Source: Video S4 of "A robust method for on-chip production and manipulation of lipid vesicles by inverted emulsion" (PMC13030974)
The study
The authors make cell-sized lipid vesicles by the inverted emulsion method in a slide with two wells joined by a channel. Vesicles form in one well; molecules added to the other well reach them by diffusion.

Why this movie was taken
It tests chemical activation of a vesicle on the chip. There is no living cell: a DOPC vesicle (0.5% DiD membrane dye) encloses an E. coli cell-free expression system and two plasmids, T7-LuxR and pLux-EGFP. LuxR bound to the inducer AHL, which can cross the bilayer, is designed to switch on the EGFP gene. AHL was added through the second well (100 nM final in the text, 1 µM in the video legend). Single panel, confocal cross-section. The colours are not explained; cyan is most likely DiD (membrane) and magenta EGFP. One frame every 5 min; the clock is hours:minutes, 00:00 to 05:40. Scale bar 10 µm.

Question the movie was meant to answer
After inducer is added, does the EGFP signal change, when and where, and does the vesicle itself change over the recording?

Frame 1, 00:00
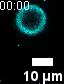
This vesicle is a cell-sized gene-expression reactor without a living cell: a DOPC bilayer encloses *E. coli* transcription and translation machinery, its fuel, and two plasmids. LuxR is made from the T7 promoter, presumably by T7 RNA polymerase in the mix. In bacteria, LuxR that binds AHL dimerises, sits on the lux promoter and recruits RNA polymerase; here that should switch on EGFP. AHL is small and lipophilic enough to cross the bilayer, whereas plasmids, ribosomes and EGFP should stay inside. The experiment therefore asks whether an outside chemical can start a gene program within a sealed compartment. Any response should lag, because AHL must diffuse from the other well, and LuxR and EGFP must be made and EGFP must fold and mature.

At the start, the membrane is closed and nearly spherical, about 14 µm across, with DiD (the likely ring signal) all around it; blur makes the nanometre-thin bilayer look micrometres thick. The lumen is dark, with no EGFP signal clearly above the noise, so the reporter appears off or below detection. This frame cannot show whether LuxR is already present or AHL has arrived, and without a no-AHL vesicle, promoter leak will be hard to separate from induction.

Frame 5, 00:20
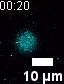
The vesicle is probably moving vertically through the optical section rather than shrinking. By 00:10 the wide DiD ring has closed into a smaller, dimmer, soft-edged disc, as expected when the plane passes from near the middle of a sphere to the membrane cap at one pole. A true collapse to this size would have to expel most of the lumen and leave excess bilayer as folds, buds or bright aggregates. None is clear, and the disc widens again slightly by 00:20, which also favours drift, though one plane cannot exclude some water loss. The vesicle has also travelled about 10 µm sideways, mostly after 00:10, so it is not held firmly; slow flow or convection in the well could carry it.

EGFP is still not detectable, but a cap section samples little lumen, so this is weak evidence that the gene is off. The earlier 14 µm is better read as a minimum diameter, since that thick ring may already have been off the equator.

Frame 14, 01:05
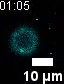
The vesicle most likely drifts back through the optical section, so the plane again cuts its lumen. The DiD disc is still only 8-9 µm across at 00:25-00:35. A dimmer centre appears at 00:40, and by 01:00 it has opened into a ring, about 13 µm across by 01:05 and so slightly narrower than at the start. This opening mirrors the earlier closing of ring into disc, as expected for a sphere crossing a plane. A bilayer cannot stretch that far, since pure lipid membranes rupture at about 2-4% area strain (PMC8564416). A collapsed vesicle could refill without stretching, but it should show folds or buds, and none is clear. The broad, soft ring suggests the section is still off the equator. Sideways travel has fallen to a micrometre or two, so the vesicle may have settled.

DiD also dims: between sections of similar width at 00:05 and 00:40 its signal falls by about half. Photobleaching is likely, though a deeper focal plane or changed gain could contribute.

The exposed lumen now gives a better test of the gene. EGFP is no higher than at the start within the noise, apart from a possible trace at 01:00-01:05. After an hour, expression is still low or undetectable, consistent with the expected lag, though slow AHL delivery or weak LuxR production could also explain it.

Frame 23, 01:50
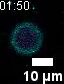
The vesicle has probably begun to make detectable EGFP. From about 01:30, and more clearly at 01:40-01:50, a faint signal in the likely EGFP channel spreads through the lumen but not the surroundings. That is where a soluble protein too large to cross the bilayer should be. EGFP diffuses across a vesicle this size in seconds, so the graininess is probably low-signal noise rather than local synthesis.

The DiD ring narrows and its outer width grows slightly, from about 14 to 15 µm, so the section is probably nearing the equator and sampling more lumen. That could unmask weak EGFP, but at 01:20 the lumen was already open and still mostly dark, which favours real accumulation. The delay could combine AHL diffusion from the other well, LuxR and EGFP synthesis, and fluorophore maturation. Promoter leak would also build up slowly, so induction by AHL is not yet shown. The membrane remains round and apparently closed.

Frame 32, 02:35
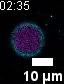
The vesicle is now clearly making EGFP, and its output is speeding up: above its starting level, the lumen signal nearly doubles between 01:50 and 02:10, then rises about two-and-a-half-fold more by 02:35. Such a curve fits a cascade in which LuxR, AHL-bound LuxR, EGFP mRNA and mature fluorophore build up in turn. As described, the circuit has no positive feedback, because LuxR comes from the T7 promoter, so the acceleration probably reflects these stacked delays and perhaps AHL still arriving. A leaky promoter would also curve upward while mRNA and maturing EGFP build up, so the shape alone does not show induction.

EGFP fills the lumen almost evenly, while the outside stays dark. A dark outside says little about leakage, because escaping protein would be diluted: in the same study's calcein-release movie a round vesicle empties and its surroundings stay dark. The rising lumen is the better evidence that the bilayer keeps EGFP in, or at least loses it more slowly than it is made. The DiD ring does not brighten, and its outer width grows only from about 15 to 16 µm, more likely a section nearer the equator than swelling. Sectioning alone could not produce so large a rise.

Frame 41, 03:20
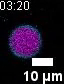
The vesicle keeps making EGFP, now at a fairly steady rate: the lumen signal roughly doubles between 02:35 and 03:20, with no obvious jump or plateau. That pattern suggests LuxR, AHL and EGFP mRNA are approaching working levels, so mature protein adds up almost linearly. Unlike a growing bacterium, the vesicle does not dilute its contents by dividing, and EGFP is stable, so the signal records accumulated product. The continued rise implies that energy and amino acids have not yet run out.

EGFP still fills the lumen without a lasting hot spot. Its steady accumulation, more than the dark surroundings, indicates that any leak through the bilayer is slower than synthesis. The DiD ring dims slightly while EGFP rises, which argues against a general brightness gain; bleaching or a slightly shifted section could explain the dimming. The vesicle stays round, at about 16 µm, and drifts only a micrometre or so. Concentration by shrinkage therefore cannot account for the rise. Induction remains likely, but promoter leak is not excluded.

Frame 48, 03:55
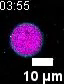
The vesicle is still making EGFP more than three and a half hours in, so its sealed supply of energy and amino acids continues to support synthesis. The lumen signal rises roughly one-and-a-half-fold, steadily until about 03:45 and then with a step at 03:50-03:55. Frame-to-frame flicker is too large to call this a change in rate. A few lumen pixels now approach the display maximum, so a later flattening could reflect clipping rather than an exhausted reaction.

EGFP still fills a closed, round membrane about 16 µm across, again ruling out concentration by shrinkage. From 03:40 to 03:55 a patch 1-2 µm across holds about a quarter less EGFP signal than the rest of the lumen. It lies on one side at 03:40-03:45 and a few micrometres further round at 03:50-03:55. Free EGFP should even out within seconds, and the patch appears in four successive frames, so something there probably displaces the protein. DiD is not raised at the patch, which gives no support to an inner vesicle with a labelled membrane; an aggregate or an oil droplet left from the inverted emulsion remains possible. AHL dependence still needs a no-inducer control.

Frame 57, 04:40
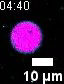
The vesicle is still accumulating EGFP after more than four and a half hours, so its enclosed machinery had not run out of fuel, at least through most of this interval. The lumen signal changes little until about 04:05, then climbs through 04:10-04:30. By 04:40 about half of the lumen sits at the display maximum, which hides any later slowing and smooths away the earlier graininess.

The small dim patch now looks like a real object: 1-2 µm across, it recurs through 04:40 on the same side of the lumen, faintest at 04:05-04:10 and clearest at 04:25 and 04:40, shifting by only a few micrometres. A free particle that small should wander across the vesicle within minutes, so it is probably tethered to the membrane or held in crowded contents. Something there displaces EGFP. DiD is not enriched in or around it, so an aggregate is perhaps likelier than an inner vesicle, and an oil droplet remains possible.

The bilayer stays closed and round at about 16 µm. The lumen keeps filling, so any EGFP leak remains slower than synthesis. Continued synthesis does not itself distinguish AHL induction from promoter leak.

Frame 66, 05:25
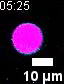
The vesicle holds a high level of EGFP, but the movie can no longer show whether synthesis continues. The lumen is brighter by 04:50, with most of it at the display maximum, and is almost uniformly there by 05:10-05:25. Continued production, a plateau from spent energy or amino acids, or even modest bleaching would look alike.

The dim patch is still present at 04:45 in the same part of the lumen, fades at 04:50-04:55, and a fainter one appears elsewhere near the membrane at 05:00-05:05. Clipping shrinks its contrast, so its later absence could mean that it left the plane or that bright EGFP masks it.

The DiD rim becomes thinner and brighter, from about 2 to 1.4 µm thick by 05:10, while its width hardly changes. This is what a section settling at the equator would show, rather than membrane being added. DiD also shows a haze just inside one side of the rim, perhaps membrane seen obliquely or an attached lipid deposit. The bilayer remains closed, round and 15-16 µm across, with no clear swelling or shrinkage. The lumen does not darken, so no large EGFP leak occurs, though saturation would hide a small one.

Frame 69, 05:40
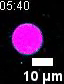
The vesicle does not visibly change in this last quarter hour. EGFP still fills the lumen at the display maximum, so ongoing synthesis and a spent reaction remain indistinguishable. A mottled area just inside the membrane at 05:30-05:40 carries extra DiD. It is therefore probably lipid, such as a small inner vesicle, a fold or membrane cut obliquely, and not the EGFP-poor patch, which showed no DiD.

Over the whole recording, the sealed cell-free system went from no detectable EGFP to a bright lumen: signal emerged around 01:25-01:50, accelerated by 02:35 and kept rising until at least 04:30. EGFP built up throughout the lumen and was not lost from it, as expected for a soluble protein held in by the bilayer. The membrane ends closed and round, about 15 µm across; the early apparent shrinkage and recovery are best explained by vertical drift, with no sign of bursting or lasting size change. DiD lost more than half its early brightness in the first 80 minutes, probably in part by bleaching.

The delayed rise fits AHL entering and activating LuxR, but one vesicle without a no-AHL control cannot exclude promoter leak.

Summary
This vesicle is a sealed gene-expression reactor: a DOPC bilayer holds *E. coli* transcription and translation machinery and two plasmids. By design, LuxR made from the T7 promoter binds AHL entering through the bilayer and activates the lux promoter to make EGFP. At 00:00 the membrane is closed and the lumen dark. By 00:10 the section has shrunk, and by 01:05 it has widened again to about 13 µm, probably because the vesicle drifted vertically through the focal plane; DiD also loses more than half its brightness by 01:20. EGFP first becomes detectable throughout the lumen around 01:25-01:50, accelerates by 02:35, and then rises at a roughly steady rate. It keeps accumulating until at least 04:30, so the enclosed fuel lasts that long. Afterward the display saturates, hiding whether synthesis continues or stops. The filling lumen shows that any EGFP leak is slower than synthesis; the dark surroundings alone would not, since leaked protein would be diluted. From 03:40 to 04:45 a small EGFP-poor inclusion recurs in the lumen. The vesicle ends round, closed and about 15 µm across. The early lag fits stacked delays: AHL delivery, LuxR and EGFP synthesis, and fluorophore maturation.

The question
Yes, the EGFP signal changes: it is undetectable at 00:00 and at most a trace at 01:05-01:20, emerges at 01:25-01:50, and is strong at 03:20 and 04:40. It appears throughout the lumen and not outside. The vesicle moves but shows no lasting change in shape or size; its early shrinkage and recovery are best explained by drift, though one optical plane cannot exclude some water loss. The movie answers clearly where the signal rises and approximately when, but not when it stops, because of saturation. It only partly tests chemical activation: without a no-AHL vesicle, promoter leak remains possible, and AHL's arrival at the vesicle is not seen.

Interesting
1. EGFP appears only about 85-110 minutes after recording begins; when AHL was added relative to that is not shown. AHL diffusion between wells might set this lag, or LuxR synthesis might. I am confident of a lag, but not its cause. Test: enclose AHL from the start, preload purified LuxR, or vary the distance to the inducer well.

2. The vesicle does not visibly swell during hours of synthesis. Hydrolysis of nucleotides and energy substrates might raise internal osmolarity, so water flow, bilayer tension or solute leak could matter. The stable late diameter, 15-16 µm, is fairly secure; true volume is not. Test: z-stacks with an inert lumen dye, at different external osmolarities.

3. A 1-2 µm patch in the lumen holds up to a quarter less EGFP signal in nearly every frame from 03:40 to 04:45, mostly on one side, without extra DiD. I am fairly confident it is real, but not what it is: an aggregate seems likelier than an inner vesicle, and an oil droplet is possible. Its recurrence on one side suggests it is held in place. Test: faster z-stacks at unsaturated exposure, with oil, protein and nucleic-acid dyes, and vesicles without plasmid.

